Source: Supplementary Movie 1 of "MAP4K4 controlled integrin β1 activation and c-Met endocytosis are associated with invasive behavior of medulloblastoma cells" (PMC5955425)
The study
The authors alter the Ser/Thr kinase MAP4K4 in human medulloblastoma cell lines, by depletion, inhibitors or expression of kinase variants, and examine migration, invasion, actin and membrane receptors.

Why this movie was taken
It is the wild-type condition, to compare with the kinase-dead one. A DAOY cell transiently expresses lifeact-mCherry (red, F-actin) and EGFP-NIK wild-type (green; NIK is the murine ortholog of MAP4K4). Single merged panel, live confocal imaging, 63x objective. Each frame is an average-intensity projection, from stacks of six planes 0.34 µm apart. Methods state 15 s intervals for 15 min; the printed clock instead runs from 0 to 1 min over 61 frames, so it may not be calibrated. Scale bar 20 µm. The colour bar at lower right is labelled Time.

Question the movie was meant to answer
Where is the wild-type kinase in the living cell relative to F-actin, and how do both behave over time?

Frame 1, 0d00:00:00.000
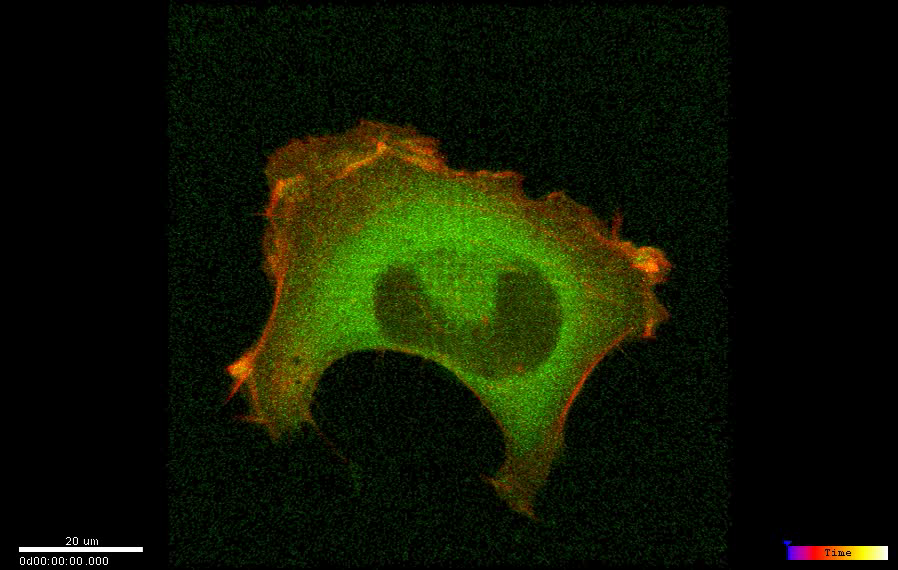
This is a single DAOY medulloblastoma cell spread on its substrate, and its actin machinery decides where it advances and where it pulls. In migrating cells generally, Arp2/3-driven branched actin pushes out lamellipodia, edges that fail to adhere fold back as ruffles, and myosin-bearing bundles tension the sides between adhesions. MAP4K4 is a cytoplasmic Ser/Thr kinase that, in other cells, promotes adhesion turnover and membrane retraction, partly through ERM proteins and integrin regulators. The experiment asks whether the active kinase (EGFP-NIK) joins these actin structures as they remodel.

At the start the cell is already polarized. Lifeact marks a broad, scalloped front with bright folds just behind its margin, probably ruffles, and a dense actin cluster at one lateral corner. The opposite side is drawn into smooth concave arcs lined by thin F-actin, ending in tapered, adhesion-like tips, as expected of an edge under tension. EGFP-NIK fills the cytoplasm and is largely excluded from the deeply indented nucleus. Its perinuclear brightness may partly reflect cell thickness, since the projection averages planes through thin and thick regions alike. Both signals overlap in the frontal folds, so some kinase reaches ruffles, but one frame cannot separate recruitment from folded, thicker cytoplasm.

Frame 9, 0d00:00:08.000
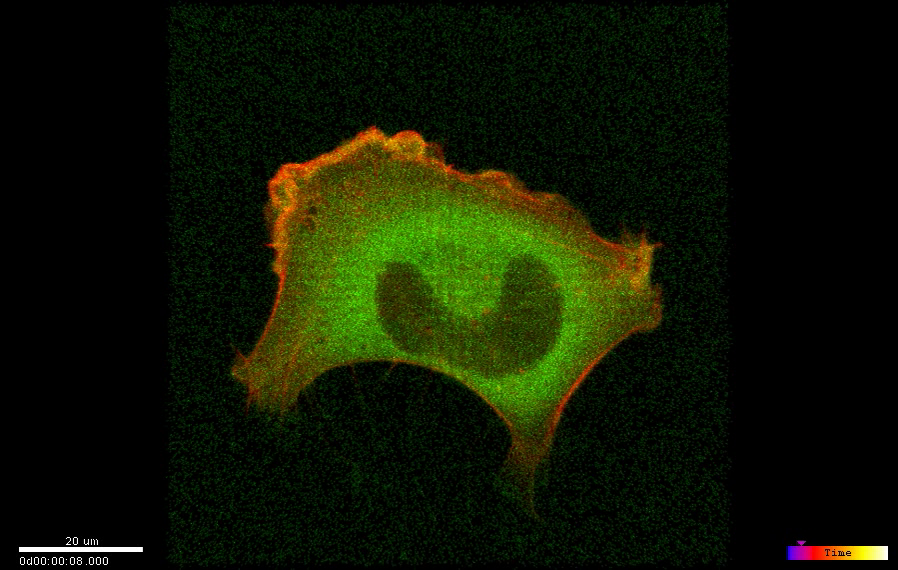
The front is repeatedly building thin actin sheets and losing them to ruffling, so protrusion yields little net advance. Lifeact shows a flap extending at the front's outer corner and collapsing into a bright, crumpled rim, while a sheet at the apex spreads and folds back; poor adhesion to the substrate probably explains this. Micrometre-scale turnover fits the Methods' spacing (about two minutes here) better than the clock's eight seconds. Small round voids now lie behind the corner ruffle, lacking kinase signal: possibly macropinosomes closed from its folds.

At the rear, the longer tail narrows toward a thin strand, and the foot on the other side loses its brightest actin spikes, suggesting weakening adhesions under tension. The arc between them shifts slightly outward and grows shallower.

EGFP-NIK stays mostly cytoplasmic and excluded from the nucleus. Its signal overlaps F-actin in each new fold, consistent with ruffle entry, but cytoplasm carried into thickened folds would look the same.

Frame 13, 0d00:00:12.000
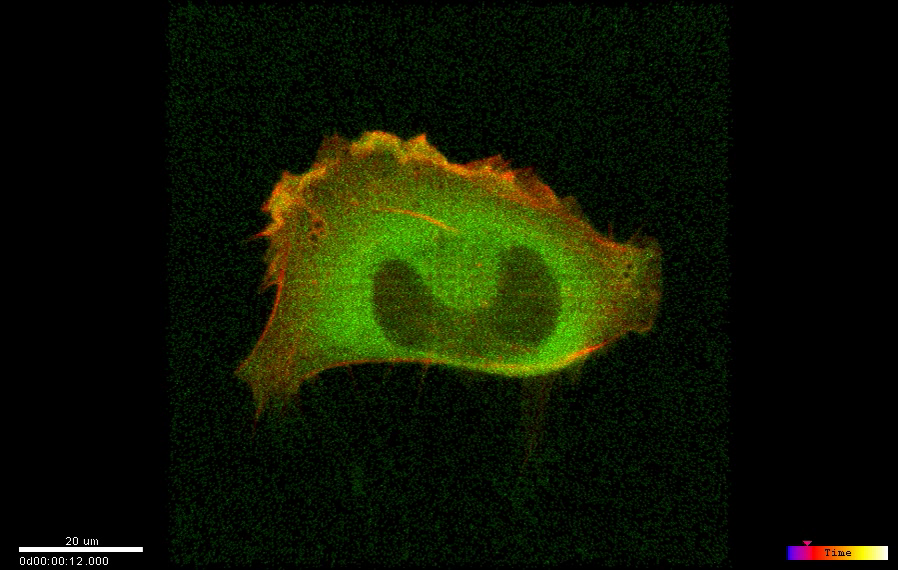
The cell pulls in its longer tail. Cytoplasm withdraws about 10 µm while faint strands stay stretched behind it, probably retraction fibres still tethered where the tip was anchored. Myosin contraction against weakened adhesions would explain this. The two concave arcs that met at the tail merge into one gently bulging rear edge, while the other foot holds. EGFP-NIK brightens with F-actin along this edge, but cytoplasm piling up there would look the same, and the kinase's role cannot be judged without the kinase-dead cell.

The front keeps cycling: sheets at the apex and outer corner spread, then fold, leaving spikes along the side. The opposite corner's dense actin gives way to a thin, smooth sheet. Voids behind the outer corner now have F-actin rims, strengthening the macropinosome reading, and similar voids appear in the opposite corner. A curved F-actin line also forms ahead of the nucleus, carrying some kinase signal: perhaps a dorsal fold or a newly bundled arc.

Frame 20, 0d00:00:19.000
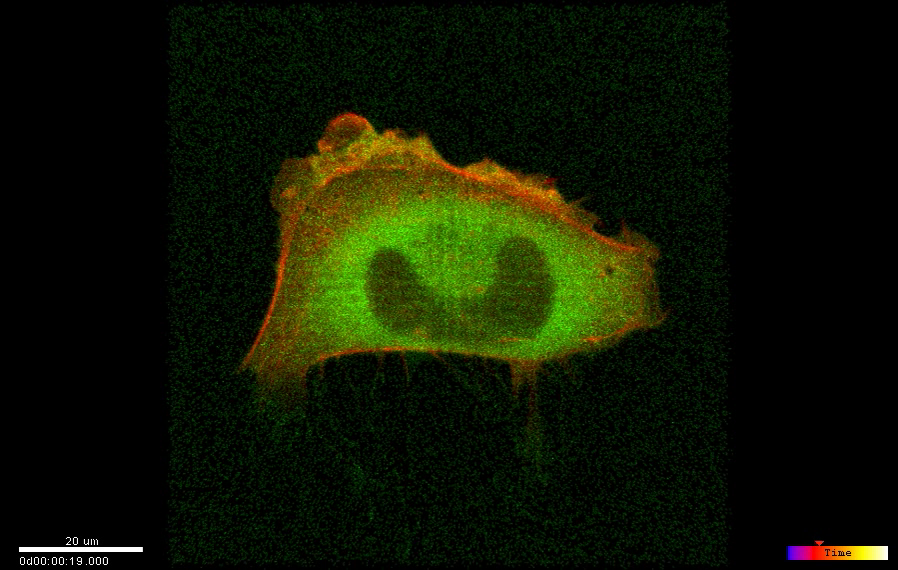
The cell consolidates its boundary into tensioned actin. Lifeact gathers into a nearly continuous arc just behind the ruffling front, while the outer side loses its spikes and straightens into a smooth, actin-lined edge. Retrograde flow and myosin probably compact lamellipodial actin into this arc. Beyond it, an apical sheet extends and collapses, then a rounded, actin-rimmed protrusion appears, perhaps a circular ruffle or bleb.

The rear follows: its bulge flattens into a concave edge up to about 3 µm further forward, trailing more retraction fibres, and the nucleus shifts slightly forward. Rims around the outer-corner voids brighten, then the voids disappear, consistent with macropinosomes shrinking or moving. The curved line ahead of the nucleus breaks up, favouring a transient dorsal fold.

EGFP-NIK loses its rear band as the bulge flattens, supporting accumulated cytoplasm rather than stable recruitment. It is weak on the new arc but stronger in the ruffles beyond, suggesting ruffle preference, though fold thickness could still contribute.

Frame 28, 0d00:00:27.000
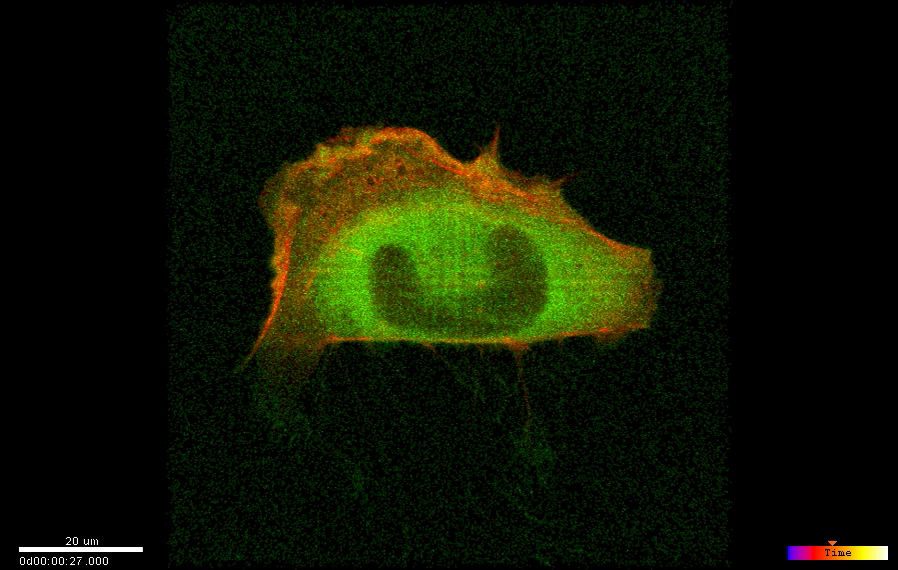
The cell restarts protrusion across edges that had been tensioned, so the actin boundary is being remodelled, not fixed. At the apex, the rounded protrusion flattens into the ruffling margin, the arc behind it loses continuity, and the F-actin-rich zone ahead of the perinuclear cytoplasm widens. The smooth outer side was only temporarily quiet: new ruffles emerge beyond its cable, which persists inside them. On the other shoulder, folds draw together into pointed spikes, perhaps collapsed ruffles or filopodia. Small dark voids appear behind the apical ruffles, again possible macropinosomes. Beside the nucleus's outer lobe, new branched F-actin lines form, possibly further dorsal folds.

The rear keeps following. Its actin-lined edge straightens and moves forward 1–3 µm, the nucleus shifts slightly with it, and the broad base of the trailing strand thins into a fibre, while the outer foot stays tethered as cytoplasm drains from its tip.

EGFP-NIK follows ruffles only partly: the apical rim is now relatively richer in lifeact, which weakens the case for stable ruffle recruitment. Weak kinase signal persists in the distal fibres, where it stands roughly three times higher relative to lifeact than inside the cell. Evenly trapped cytoplasm would not give that ratio, so kinase bound to membrane is plausible, although faint lifeact may be under-registered. EGFP-tagged MAP4K4 also marks retraction fibres in A431 carcinoma cells (PMC10300198).

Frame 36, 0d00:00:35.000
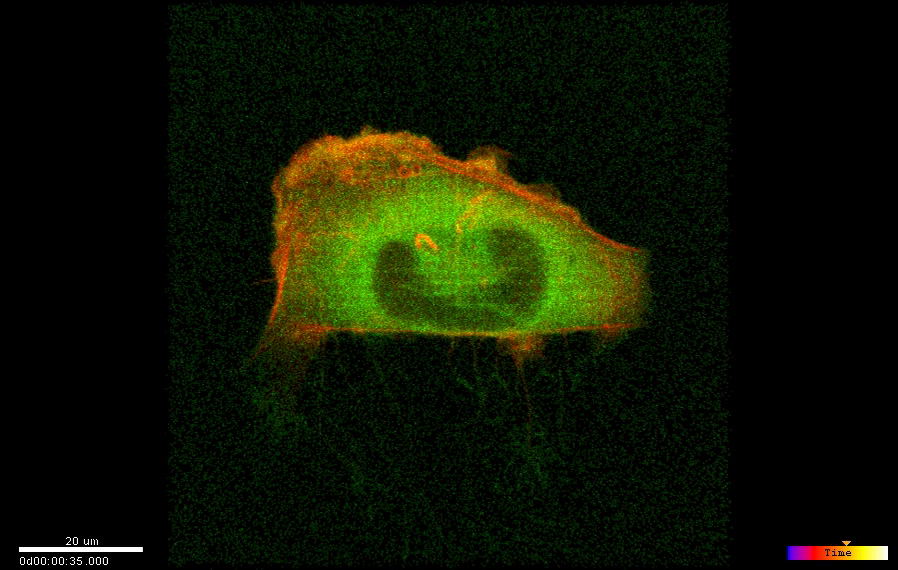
The cell assembles more F-actin over its body while its margin keeps remodelling. A lifeact line ahead of the nucleus's outer lobe strengthens and fades, then another appears beside the opposite lobe. A dot in the nuclear indentation brightens and opens into a hook. Recurrence favours transient dorsal ruffles, with the hook perhaps a small circular ruffle; actin around an internal vesicle is also possible. At the front, the arc re-forms as a continuous cable along the shoulder, whose spikes give way to lobed ruffles. A pair of apical voids has clear F-actin rims, as expected of macropinosomes.

The outer side protrudes, then folds back, and its foot shortens. The rear edge advances about 1 µm, although a small actin-rich protrusion sprouts at the strand's base, showing the rear can still polymerize actin.

EGFP-NIK overlaps the dorsal structures without clear enrichment above surrounding cytoplasm. Its signal still traces several lifeact-poor retraction fibres, consistent with membrane association.

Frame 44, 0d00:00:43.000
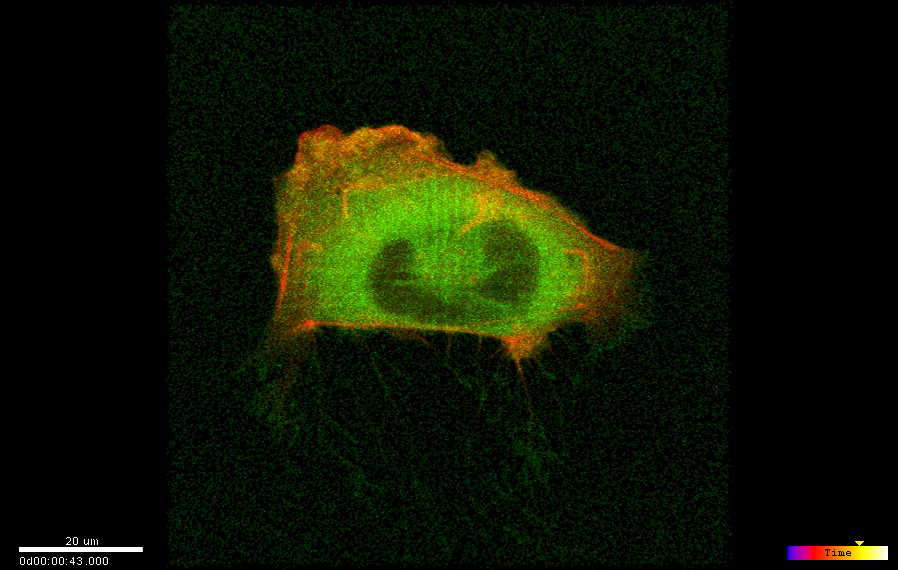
The cell re-anchors part of its rear while the front keeps cycling. The small protrusion at the strand's base sharpens into a pointed, actin-rich foot with a lifeact-positive fibre, and the once-straight rear edge now tilts toward it, with a new concave notch beyond. This suggests a load-bearing attachment, perhaps a renewed adhesion resisting contraction. As the foot spreads, the rear-edge cable does not follow the new contour: the stretch from mid-rear to the lateral corner peels away and remains as a straight line inside the cell. The lateral corner draws in about 3 µm, leaving a thin F-actin-rich zone with a curved actin line inside it.

At the apex, a pointed spike forms and vanishes, then broad lobes spread; its shape fits a filopodium or a pinched ruffle. The earlier pair of rimmed voids closes up, but new actin-rimmed voids form nearer the outer corner, so probable macropinosome formation continues. Over the cell body, the hook shrinks and a curved structure appears briefly farther forward, while the line beside the opposite nuclear lobe branches and persists, so dorsal actin structures differ in lifetime.

EGFP-NIK overlaps the branched structure without clear enrichment and is relatively weak in the actin-rich corner, so F-actin alone does not predict kinase accumulation. It still faintly traces lifeact-poor retraction fibres.

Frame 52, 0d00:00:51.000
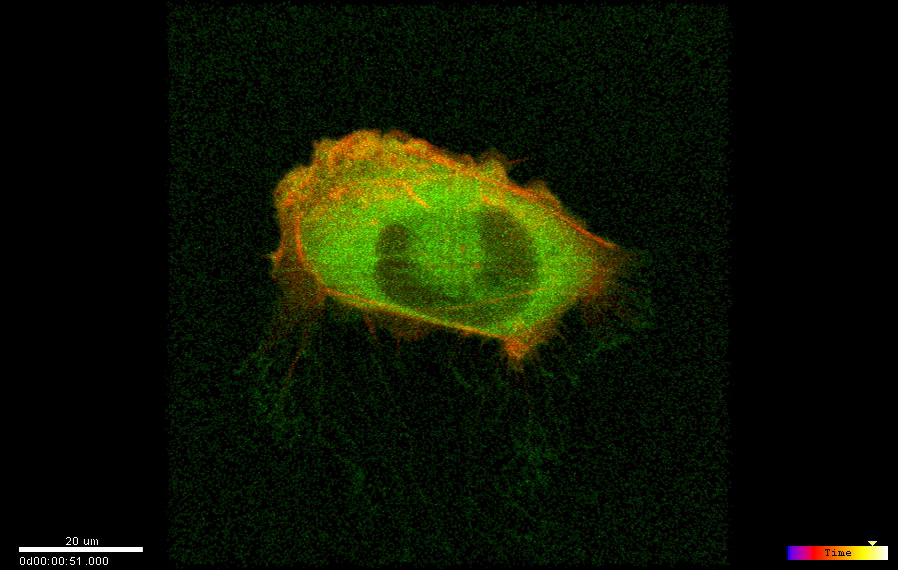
The cell body now draws away from its outer rear foot while the re-formed foot on the other side holds. The actin-lined rear edge therefore pivots: its outer end moves forward about 6 µm while the other barely shifts. This unequal movement supports the load-bearing attachment proposed earlier. Myosin contraction probably drives the pivot. The outer foot is left as a lifeact-rich, kinase-poor web with fibres still tethered, and a thin F-actin sheet spreads beyond the rear cable.

The outer-side cable bows around the retreating cytoplasm as the broad frontal sheet compacts into crowded ruffles, so the cell rounds more than it advances. The stretch of rear cable stranded inside the cell when the foot spread becomes a clear line across the nuclear region toward the opposite lateral corner. It stays straight, so it may still bear tension between mid-rear and that corner.

The branched structure beside the nuclear lobe fades and a new streak forms ahead of the nucleus, so the branched structure proved transient too. EGFP-NIK spreads with the cytoplasm into the formerly thin outer region and overlaps ruffles, without clear enrichment on the internal cable.

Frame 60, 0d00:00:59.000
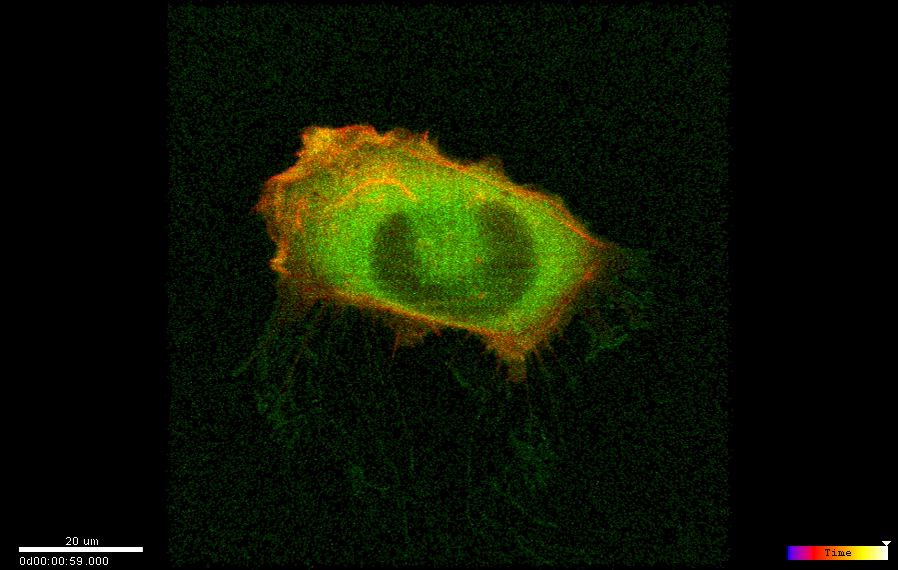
The cell remodels part of its tensioned boundary and protrudes again. The outer-side cable breaks into fragments as ruffles beyond it move the front's outer corner outward about 3 µm. Cable disassembly may release this edge, but the order does not prove cause. At the apex, a thin sheet spreads, bears brief spikes, then folds into a bright ruffle, with possible macropinosomes behind it.

The internal line left over from the rear cable shortens and fades to remnants, as expected if a bundle that has lost its place at the edge is dismantled. Ahead of the nucleus, the streak lengthens into a persistent arc, perhaps a dorsal ruffle or bundled arc.

The re-formed rear foot broadens into a thin actin sheet, then begins to contract toward a stub, and a spike flicks out briefly from the mid-rear sheet. The nearby lateral corner withdraws about 2 µm, leaving tethered fibres.

EGFP-NIK remains cytoplasmic and nucleus-excluded. It overlaps folds without tracking F-actin consistently, yet persists faintly in lifeact-poor fibres. Whether its activity drives this turnover requires the kinase-dead comparison.

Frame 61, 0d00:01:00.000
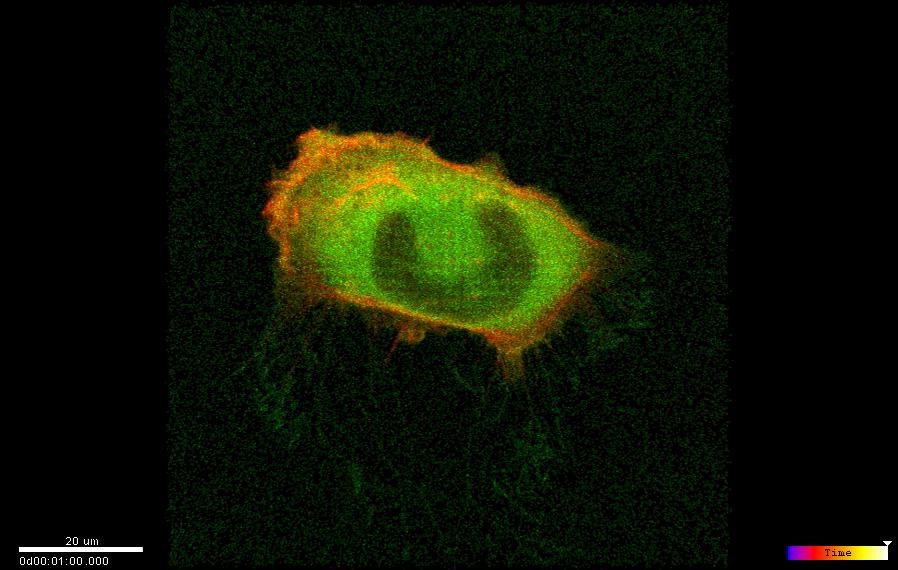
The front folds back in a single frame interval, about 15 s by the Methods' spacing. Its outer corner gives back roughly half of the 3 µm it had just gained, and the scattered ruffles there crowd into a denser lifeact band. This fits a poorly attached lamellipodium collapsing under retrograde flow. The re-formed rear foot narrows toward a stalk, so its sheet was short-lived, while its attachment still holds. On the mid-rear edge, a thin flap curls into a small actin-rimmed ring around a dark centre, probably a folded ruffle or a forming macropinosome. The rear cable and nucleus barely move, and the dorsal arc persists with more diffuse F-actin around it.

EGFP-NIK ends as it began, cytoplasmic and nucleus-excluded, and the compacted front stays relatively lifeact-rich. Over the movie, the kinase reaches ruffles and retraction fibres without stably concentrating on F-actin. Transient or low-level association remains possible, and only the kinase-dead cell can test what its activity contributes.

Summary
This cell retracts its rear more than it advances its front, so its outline shrinks from about 2,430 to 1,520 µm². F-actin probably pushes sheets outward at the front, while actomyosin tension and adhesion strength decide which parts of the rear withdraw. At clock 0 s the cell is broadly spread, with a ruffling front and two rear feet separated by a concave arc. By 12 s the longer tail has withdrawn, leaving tethered fibres. By 35 s a straight, actin-lined rear edge spans the cell, and a new protrusion forms near the old tail. That protrusion becomes a foot that holds while the opposite rear end pulls forward, tilting the edge by 51 s; part of the old rear cable is stranded inside the cell (43 s) and later fades. The lateral corner also draws in. Frontal sheets extend and fold throughout, yet the apex ends almost where it began, whereas the nucleus shifts about 7 µm toward it. Dorsal actin lines and hooks come and go. At 60 s the front's outer corner folds back. The clock is probably uncalibrated; the Methods imply about 15 minutes.

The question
The movie answers this partly. EGFP-NIK stays mainly cytoplasmic and nucleus-excluded, while lifeact marks ruffles, edge cables and dorsal structures. Both brighten in ruffles (0, 12 s), but the kinase shows no clear enrichment on the rear cable (35, 51 s) and exceeds its surroundings by only about a tenth or less on dorsal structures where lifeact rises by more than half. Brief kinase brightening at the rear (12 s) was lost as the edge flattened, so accumulated cytoplasm explains it better than stable recruitment. The clearest departure from the cytoplasmic pattern is the retraction fibres, where kinase signal is high relative to lifeact. Averaged planes, varying thickness and the lack of a volume marker leave weak or transient association unresolved. The companion kinase-dead cell keeps nearly constant area and thick straight F-actin bundles, and its edge sweeps about half as much area per frame although the cell is larger. This fits published kymographs of DAOY cells, in which lamellipodial F-actin dynamics are higher with wild-type than with kinase-defective MAP4K4 (PMC4302160), but one cell each, of different shape and partly out of the field, cannot establish cause.

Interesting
First, EGFP-NIK signal persists in lifeact-poor fibres and patches where the rear had been, including a patch behind the cell already present at 0 s. Relative to lifeact, it is roughly two and a half to four times higher there than inside the cell, which argues against evenly trapped cytoplasm and for kinase bound to membrane left behind, perhaps including migrasomes. Tagged MAP4K4 also marks retraction fibres in A431 cells (PMC10300198). The kinase-dead cell shows similar fibres, so retention probably does not need kinase activity. I am confident of the signal, less so of its cause, because weak lifeact may be under-registered. EGFP alone, a membrane dye and a tetraspanin marker would test this.

Second, dark voids behind ruffles gain F-actin rims (12, 35 s, and again before 43 s), suggesting macropinocytosis, which could affect receptor uptake. Confidence is moderate, because uptake is not shown. Fluorescent dextran, with and without EIPA, would test it, and comparison with kinase-dead cells would test dependence on activity.

Third, the nucleus keeps a deep indentation facing the front while it moves forward. The centrosome and Golgi may sit there and orient the cell. The shape is clear, but this explanation is a guess. Pericentrin and Golgi markers, with microtubule depolymerization, would test it.

